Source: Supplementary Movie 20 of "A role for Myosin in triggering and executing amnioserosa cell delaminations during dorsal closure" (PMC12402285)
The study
The authors film living Drosophila embryos during dorsal closure, when the epidermal sheets move to the dorsal midline over the amnioserosa, an extra-embryonic tissue. They change non-muscle Myosin activity in all or some amnioserosa cells and study how single cells leave the tissue (delamination).

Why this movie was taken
It combines two changes in the same groups of cells. Genotype ECad:GFP; prd-GAL4/UAS-NLS:mCh, UAS-RHG miRNA; UAS-ctMLCK. prd-GAL4 drives expression in alternate segments of the epidermis and amnioserosa. ctMLCK is constitutively active Myosin light chain kinase, used to raise Myosin activity; RHG miRNA inhibits the pro-apoptotic genes reaper, hid and grim. Green: E-cadherin (cell outlines). Red: nuclei of expressing cells. Single dorsal view, maximum projection of confocal sections. Printed clock 0 to 262 min, about 2 min per frame. Scale bar probably 10 µm (stated for the figures only).

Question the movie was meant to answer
With apoptosis inhibited in the cells with raised Myosin activity, which amnioserosa cells, red or unmarked, delaminate, if any, and when?

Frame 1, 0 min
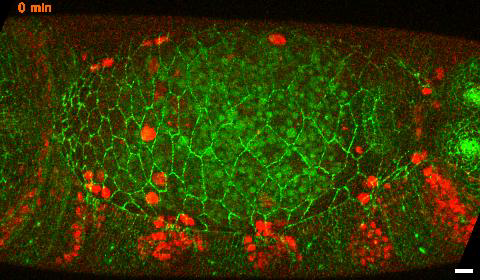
The amnioserosa, a single sheet of large, flat cells, covers the dorsal opening, and the epidermis flanks it. In normal closure, pulsing actomyosin beneath the apical surface shrinks the amnioserosa cells, E-cadherin junctions pass that tension from cell to cell, and the sheet helps an epidermal actin cable draw the flanks together. A minority of cells leave early by delamination, often with caspase activation. Here ctMLCK should raise Myosin contractility in the prd stripes, while the RHG miRNA lowers reaper, hid and grim in the same cells. The test is whether contractility can still expel a cell whose apoptotic trigger is blunted, or whether its neighbours go instead.

At time zero closure has far to go. The amnioserosa is broad and continuous, with polygonal E-cadherin outlines and smaller cells packed at one end, probably anterior since the paired E-cadherin-rich structures opposite look like posterior spiracles. NLS:mCh marks clustered small nuclei in epidermal stripes and a few scattered larger amnioserosa nuclei, so expressing cells sit among unmarked ones. I see no clear rosette around a collapsing cell, though the granular central signal, probably underlying yolk, obscures some junctions. A single frame cannot show whether any cell is already constricting.

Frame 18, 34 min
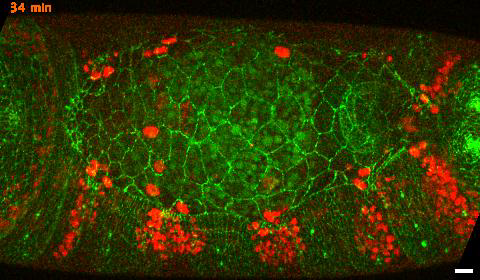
The amnioserosa is contracting as a whole, with no clear loss of a marked cell so far. The marked nuclei at both epidermal margins have shifted inward by several micrometres over 34 min. In the anterior amnioserosa, the three prominent marked nuclei persist and lie closer together, consistent with the cells between them shrinking across the embryo's width. The small cells at the anterior end have condensed into a narrower, E-cadherin-rich band, so tissue is probably being taken up at that corner as the flanks begin to converge.

ctMLCK has therefore not produced visible early expulsion of the marked cells. Either the extra contractility is still balanced by neighbours and adhesion, or the blunted apoptotic pathway holds these cells in place; this movie alone cannot separate the two. Several unmarked central junctions now converge tightly, but I cannot yet tell ordinary pulsing from an exit.

A small NLS:mCh body near the posterior amnioserosa changes position too freely for a resident nucleus; it is probably debris, perhaps carried by a haemocyte.

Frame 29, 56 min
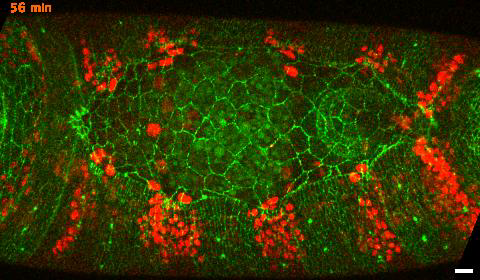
Closure is now advancing on both flanks. The leading marked nuclei have moved several micrometres towards the midline since 34 min, and more of the far epidermal stripes has come into view, though slight rolling of the embryo could contribute. At the posterior canthus the two flanks form a sharper V with straight, E-cadherin-rich edges, as expected if actin cables there are under tension. The small anterior cells have condensed further.

The marked amnioserosa cells still show no clear expulsion. The bright anterior nucleus persists within the sheet, and the posterior one stays between the converging flanks. Another anterior nucleus now abuts the epidermal margin, which has advanced to meet it; that cell may be taken in at the edge rather than delaminating.

The tight central convergence of junctions has loosened, which favours pulsing. Next to it, however, one amnioserosa cell without a clear marked nucleus does not recover: a tall triangle at 44 min, it has lost roughly a third of its outline by 56 min. Ordinary contraction could do this, but the cell is worth following. Small NLS:mCh fragments near the posterolateral margin cannot be traced to a collapsing cell.

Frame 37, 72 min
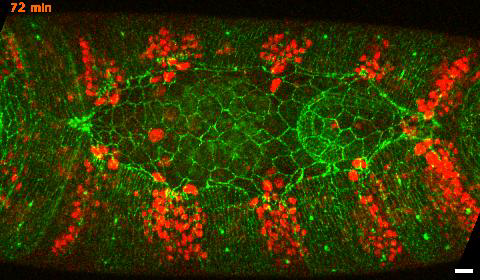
Closure is progressing on both flanks: near the anterior stripes, the opening narrows by about a fifth in 16 min. The marked nuclei at both margins move inward, so rolling of the embryo alone cannot explain this, although it may exaggerate the far flank's advance. The far leading edge now has a straight, E-cadherin-rich border, consistent with tension along its actin cable. The small anterior cells have packed into a compact plug, probably where zippering begins.

The bright marked amnioserosa nucleus still sits in the sheet. Fainter ones beside the near flank have gathered at the advancing margin, which suggests uptake there rather than isolated expulsion.

In the centre, the triangular cell that was shrinking at 56 min keeps contracting and is now clearly smaller than its neighbours. This could be an early delamination, but a pulse remains possible, and I see no marked nucleus in it.

The round E-cadherin-rich structure emerging under the posterior amnioserosa is probably gut, not a delamination rosette. A small NLS:mCh body crosses from the near flank onto it between about 58 and 72 min, covering roughly 20 µm and passing cell borders. It is therefore too mobile to be an amnioserosa nucleus and is probably carried by a wandering cell beneath.

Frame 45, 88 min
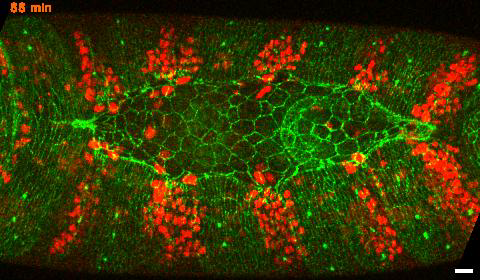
Closure continues on two fronts: both flanks draw inward, and zippering now looks under way at the anterior canthus. The middle of the opening has narrowed by roughly another fifth in 16 min, with more travel at the far flank. The compact anterior plug has become a thin E-cadherin-rich line tapering along the midline, as expected if opposing epidermal edges are joining into a seam.

The central triangular cell almost loses its outline at about 76-80 min, then reopens by 84-88 min as a diamond only 5-6 µm across. It is pulsing, but around a smaller size than its neighbours, so an eventual exit is still possible.

The bright marked anterior nucleus remains in the sheet but looks smaller and more irregular. Its cell may be contracting, or the nucleus may be condensing or shifting in depth; without a rosette, this is not an exit. A fainter, patchy NLS:mCh signal posterior to it fades by about 78 min while the outlines over it stay open, so it probably lay beneath the sheet or left focus.

Over the probable gut, which has moved anteriorly, the NLS:mCh body that wandered in now rests beside a small amnioserosa cell with strong E-cadherin borders. It arrived from elsewhere, so it does not mark that cell, and the gut signal beneath may exaggerate the outline.

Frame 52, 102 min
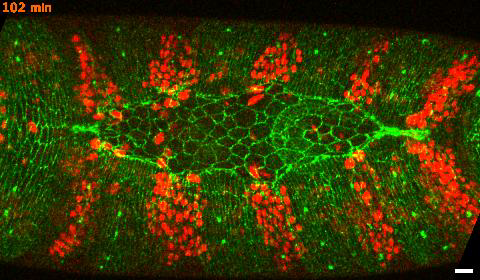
Zippering has now taken hold at the posterior canthus. The two E-cadherin-rich epidermal edges, still separate at 88 min, met by about 96 min and now form a thick midline seam that lengthens anteriorly. The anterior canthus barely advanced, so closure is currently faster at the posterior end. Mid-opening width falls by roughly a fifth, mostly through travel of the far flank. In wild-type embryos, actin-rich protrusions from facing leading-edge cells join such seams, while cables and amnioserosa contraction bring the edges within reach.

The bright marked anterior nucleus persists, now elongated, so its shrinkage at 88 min was not the start of an exit. Marked nuclei by both flanks also remain. One, beside the near flank anteriorly, lies by a small, strongly E-cadherin-outlined apex; it may be constricting, but could equally be squeezed at the advancing margin.

Two unmarked cells towards the far flank now stand out as small, one touching the marked nucleus of the third stripe and one between the second and third stripes. At 92 min each covers about 40 µm², less than half the size of typical neighbours, and both are shrinking, though so are those neighbours. The small central cell narrows again too. The NLS:mCh body stays with the gut and reports on none of them.

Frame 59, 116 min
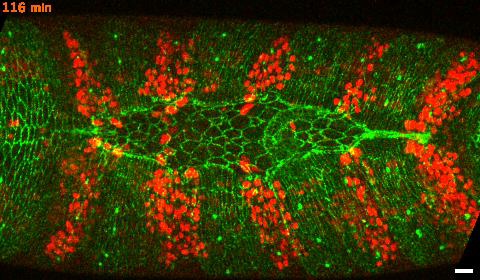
Closure continues mainly by tissue contraction and posterior zippering. The mid-opening narrows by about another fifth in 14 min as the amnioserosa cells pack together, and the posterior fork moves roughly 7 µm anteriorly, leaving a longer, thinner seam. The anterior canthus still lags, although marked epidermal cells from the two flanks draw closer beside it.

The two small unmarked cells near the far flank keep constricting and are down to about 20 µm², while their neighbours average about 60 µm². E-cadherin brightens around the one beside the third-stripe marked nucleus, and the surrounding junctions point into it, as a forming rosette would. A small ring over the gut's anterior rim is closing as well, although gut signal makes that outline less certain. Unmarked cells thus look like the ones starting to leave.

The NLS:mCh body leaves the gut cell beside which it rested and drifts about 10 µm anteriorly, past several cell borders. It is probably debris or material carried by a haemocyte under the sheet; an earlier, unseen death could have produced it.

The bright marked anterior nucleus persists, as do the elongated ones at both margins. The small apex by the near-flank marked nucleus also remains at the edge, so crowding fits there better than expulsion. No marked cell has clearly delaminated, despite the expected extra contractility.

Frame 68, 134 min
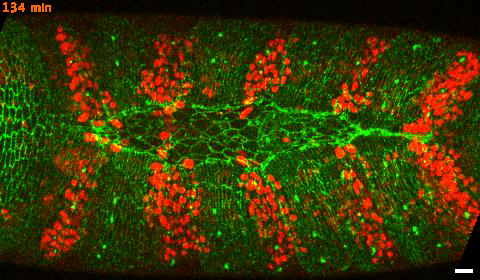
Unmarked amnioserosa cells now leave the sheet. The small cell touching the third-stripe marked nucleus at the far flank closes to a bright E-cadherin knot by about 126 min, its neighbours drawn round it. The second, between the second and third stripes, shrinks to a point by about 128-132 min, and its neighbours then meet where it was. Both closed within about half an hour from roughly 30 µm², while cells around them stayed near 55-60 µm², so this is delamination rather than the general contraction. The ring over the gut's anterior rim also ends as a persistent knot, a probable third exit. The small central cell followed since 56 min blurs into a cluster of junctions, a possible fourth.

Both flanks keep closing. Over 18 min the opening narrows by about a quarter over the gut and an eighth at mid-length, again mostly by far-flank travel. The posterior fork advances only about 4-5 µm, and the anterior canthus barely moves.

The bright marked anterior nucleus, its neighbour near the far edge and the elongated marked nuclei at both margins all persist and ride inward. No rosette closes around them. So cells with expected high Myosin activity and blunted apoptosis stay, while cells with neither change go, some in direct contact with them. The contact may be incidental, since some wild-type cells also delaminate. The loose NLS:mCh body shifts a little, then nearly settles.

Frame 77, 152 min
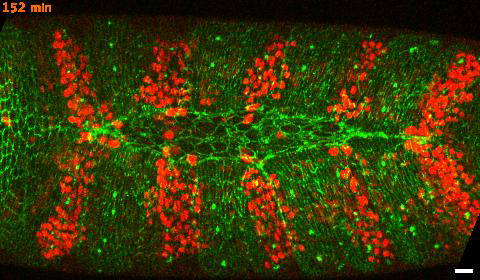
The anterior canthus, which had lagged, now begins to close. Marked epidermal cells of the same prd stripe draw together across the midline, their facing nuclei going from roughly 13 to 10 µm apart, and E-cadherin fills the gap between them. The junction-rich wedge extends a few micrometres posteriorly, so the flanks are probably joining there, although faint outlines prevent me from placing the first contact. The posterior fork also creeps forward by only a few micrometres. Mid-opening width falls by about a sixth, still mainly through far-flank travel, while the remaining amnioserosa cells crowd together.

The E-cadherin knots left by the cells that closed near 126 min persist, so junctional material outlasts those exits. The central cluster settles into a point where several neighbours meet by about 136-140 min, as expected if that small cell has gone as well. Close by, toward the far flank, another small unmarked cell breaks up into a tangle of bright junctions, a probable further exit.

The bright marked anterior nucleus stays round and intact, shifting about 2-3 µm posteriorly with its neighbour rather than breaking up. Marked nuclei at both margins ride inward too. The small apex by the near-flank marked nucleus is no longer resolved after about 140 min, but that nucleus remains whole. Its cell may have been overtaken at the margin or may have closed its apex; this is the one marked cell whose fate I cannot call.

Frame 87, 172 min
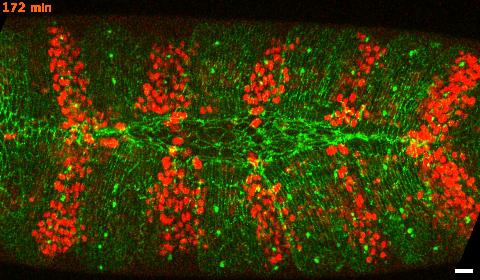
Zippering is now clearly under way at the anterior canthus. The broad E-cadherin wedge narrows into a short, thick midline seam by about 166 min, and its fork moves roughly 4-5 µm posteriorly. Marked cells from both halves of the same prd stripe flank the seam, and anterior to it the stripe is almost continuous across the midline. This fits the segment matching known from other work, where leading-edge protrusions pair like with like. The posterior fork advances little. The opening narrows by about a seventh at the second stripe but hardly at all at the third, so contraction has become uneven or is slowing.

The bright marked anterior nucleus remains intact, but the gap between it and the marked nucleus at the near margin falls from about 9 to 6 µm. Its cell is probably being crowded toward that edge as the far flank advances; no rosette forms around it. The loose NLS:mCh body is no longer distinguishable. No marked exit is visible, while crowded, blurred junctions still leave unmarked exits unresolved.

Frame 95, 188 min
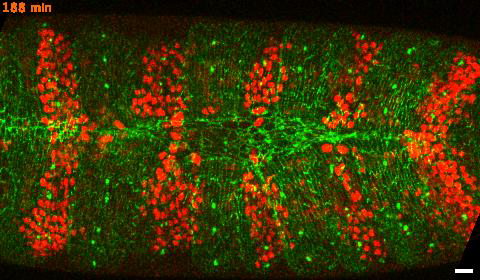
Anterior zippering is now the faster front. The fork hardly moves until about 180 min, then runs roughly 10 µm posteriorly as a blurred, E-cadherin-rich band fills the narrow wedge behind it. That band probably combines joining leading edges with amnioserosa squeezed beneath them. The marked stripe anterior to it shifts about 4-7 µm anteriorly while the third stripe hardly moves, so the anterior epidermis is being drawn forward, perhaps by concurrent head involution. The opening narrows by about a fifth at the second stripe and a tenth at the third; the posterior fork advances only slightly.

The bright marked anterior nucleus stays intact while the far-margin nucleus closes from about 14 to 9 µm away, so the converging edges are hemming it in rather than the sheet expelling it. Amnioserosa outlines between the second and third stripes fade, probably as cells sink or leave focus. No marked exit is visible, but unmarked exits there cannot be excluded.

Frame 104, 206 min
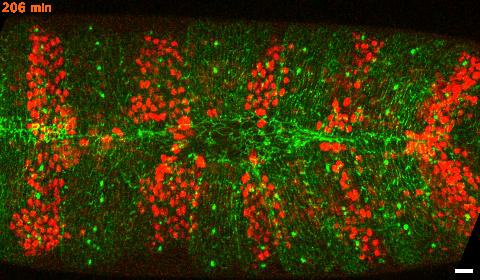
The anterior seam is consolidating while the middle of the opening stalls. The blurred E-cadherin band behind the anterior fork thins into a compact midline line, mostly by about 200 min, so joined edges are probably tightening as amnioserosa sinks beneath. The flanks also draw in a few micrometres around the fourth stripe, but show no clear convergence at mid-opening.

The most anterior prd stripe slides about 6 µm further forward. Three marked nuclei on the midline behind it largely stay put, one emerging from the stripe's trailing edge, while the other two line up along the seam. That relative slippage suggests they lie below the epidermis, probably in internalised amnioserosa cells that survive, as inhibited apoptosis would allow; depth is not resolved here.

At the second stripe, the bright marked nucleus remains intact, now only about 6 µm from its far-margin neighbour. Marginal squeezing still fits better than expulsion. No marked exit is visible, and faint central outlines leave unmarked exits unresolved.

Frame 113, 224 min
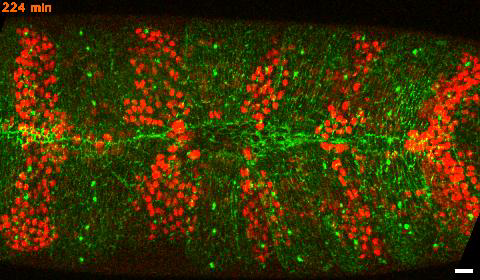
The mid-opening resumes closing after its stall. At the second and third stripes, the facing marked epidermal nuclei draw about a fifth closer, and the E-cadherin-rich edges between them narrow the gap from both sides. The remaining posterior amnioserosa cells are packed into a thin, junction-rich wedge. Farther forward their outlines fade, probably because they sink beneath the advancing epidermis, although loss of focus could look the same. The anterior seam sharpens up to the second stripe, whose halves are now nearly joined across the midline.

There, the bright marked nucleus and its far-margin neighbour now almost touch and both remain intact, so the cells are being gathered in by the flanks. I see no marked exit; unmarked exits in the faded region cannot be excluded.

The most anterior stripe slides another 5-7 µm forward, but the three midline nuclei behind it now travel about 4-6 µm with it. That weakens my 206 min argument from slippage that they lie below the epidermis. They do persist, consistent with survival.

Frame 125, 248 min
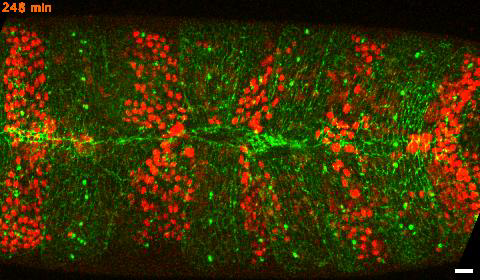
Closure is reaching its last stage: the remaining opening is now a lens-shaped slit between the second and third stripes, bounded by two E-cadherin-rich leading edges that have come to within about 7 µm at its widest. At the third stripe, the facing marked epidermal nuclei draw about a quarter closer. The posterior amnioserosa condenses, mostly by 244 min, from a long wedge into a compact knot of very small outlines, probably through residual contraction plus squeezing by the flanks. Inside the slit, outlines remain faint, so cells there probably lie below the edges.

At the second stripe, the bright marked nucleus and its neighbour stay intact at the closing margins. I still see no marked exit, and unmarked ones remain unresolved.

The most anterior stripe moves about 6 µm forward, while the midline nuclei behind it move roughly 10 µm, crowd together and blur. This renewed slippage revives the idea that they are internalised amnioserosa cells, although focus could explain the blur.

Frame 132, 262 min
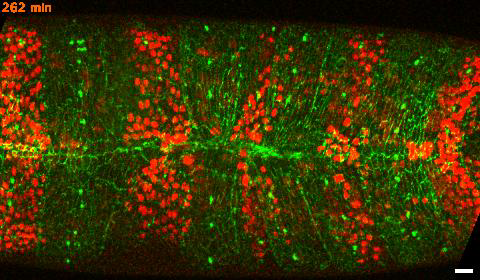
The two leading edges now meet, and dorsal closure is essentially complete at the surface. The slit between the second and third stripes is down to about 3 µm by 256 min, and its E-cadherin-rich borders become one seam by 260-262 min. At the third stripe the facing marked nuclei draw only slightly closer; the whole embryo shifts by about 5 µm in the last interval, so movement of one flank cannot be read from it. Elongated epidermal outlines converge on this last-closed stretch, as expected if the sheets are stretched towards it. The posterior knot flattens into a thin band, so remaining amnioserosa is probably being pressed beneath the seam.

The large marked nuclei at the second stripe are still visible beside the seam, although one blurs into its neighbours. The midline nuclei farther forward blur and fade just behind the most anterior stripe, slightly off the seam. That fits internalised cells, but does not prove it.

I saw no clear delamination of a marked cell before the flanks arrived, whereas at least two unmarked cells had closed and left by about 132 min. Suppressed apoptosis is the likely reason for the retention despite raised Myosin activity, since extra contractility alone should favour exit; one embryo does not settle it.

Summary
Dorsal closure couples a shrinking amnioserosa to two advancing epidermal sheets. From other work, pulsatile actomyosin contracts the amnioserosa, delaminating cells add pulling force, leading-edge actin cables help draw the flanks in, and protrusions zip them together (PMC4718732).

Here the broad amnioserosa at 0 min contracts as a sheet. With a 10 µm scale bar, the mid-opening is about 50 µm wide at 88 min and 30 µm at 134 min. Closure there then slows: the width hardly changes, at 25 to 21 µm, from about 150 to 206 min, before falling again. Posterior edges met by about 96 min; clear anterior zippering followed from about 166 min and sped up after 180 min. The last slit, between the second and third stripes, sealed by about 260 min as the remaining amnioserosa was probably pressed beneath. Closure therefore completes at the surface despite the expected patchy rise in Myosin activity.

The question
Unmarked cells delaminate; no marked cell clearly does. Two unmarked cells towards the far flank shrink from about 40 µm² at 92 min to 20 µm² at 116 min and close by about 126 and 132 min, while their neighbours stay near 55-60 µm² during the final collapse. An outline over the gut rim (by about 126 min), a central cell that pulsed from 56 min and was lost by about 140 min, and another small cell near 150 min are probable further exits. I see no marked nucleus in any of them. Later exits are hidden by crowding.

The bright anterior nucleus and several other marked nuclei stay intact until the flanks arrive. One near-flank marked cell loses its visible apex after about 140 min but keeps a whole nucleus, so its fate is open.

In the paper's embryo with ctMLCK but no RHG miRNA (Movie 12), several marked amnioserosa cells of the second stripe lose their outlines and nuclei well before closure, between about 66 and 126 min on its clock. The contrast suggests that raised Myosin activity needs the apoptotic genes to expel cells. With one embryo of each, and fewer marked amnioserosa cells here, this is strong support rather than proof.

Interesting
1. Unmarked exits happen in a sheet whose altered cells stay, and one lies against a marked cell. Contractile neighbours that cannot die might load and eject unaltered cells, or these may be the ordinary minority of wild-type exits. The exits are well supported, the cause is not. Count exits by distance from marked cells, with and without ctMLCK.

2. Bright E-cadherin knots remain for at least 30 min where cells closed. They may be shed junctions or apices held just below the sheet. Confidence is moderate, because the projection hides depth; use z-resolved imaging.

3. The canthi zip at different times: posterior seam by about 96 min, clear anterior seam from about 166 min. The timing is fairly secure, its cause is not. Compare control embryos and laser-cut the cables near each canthus.

4. Three marked midline nuclei behind the most anterior stripe persist at 206 min and fade late. They may be internalised amnioserosa cells that survive because RHG genes are blunted. Confidence is low to moderate; add an amnioserosa marker and a caspase reporter.

5. Loose NLS:mCh bodies travel about 20 µm across cell borders (58 to 72 min, then 102 to 116 min). Haemocytes with engulfed debris have been suggested for similar bodies elsewhere (PMC4718732); label haemocytes to test it.

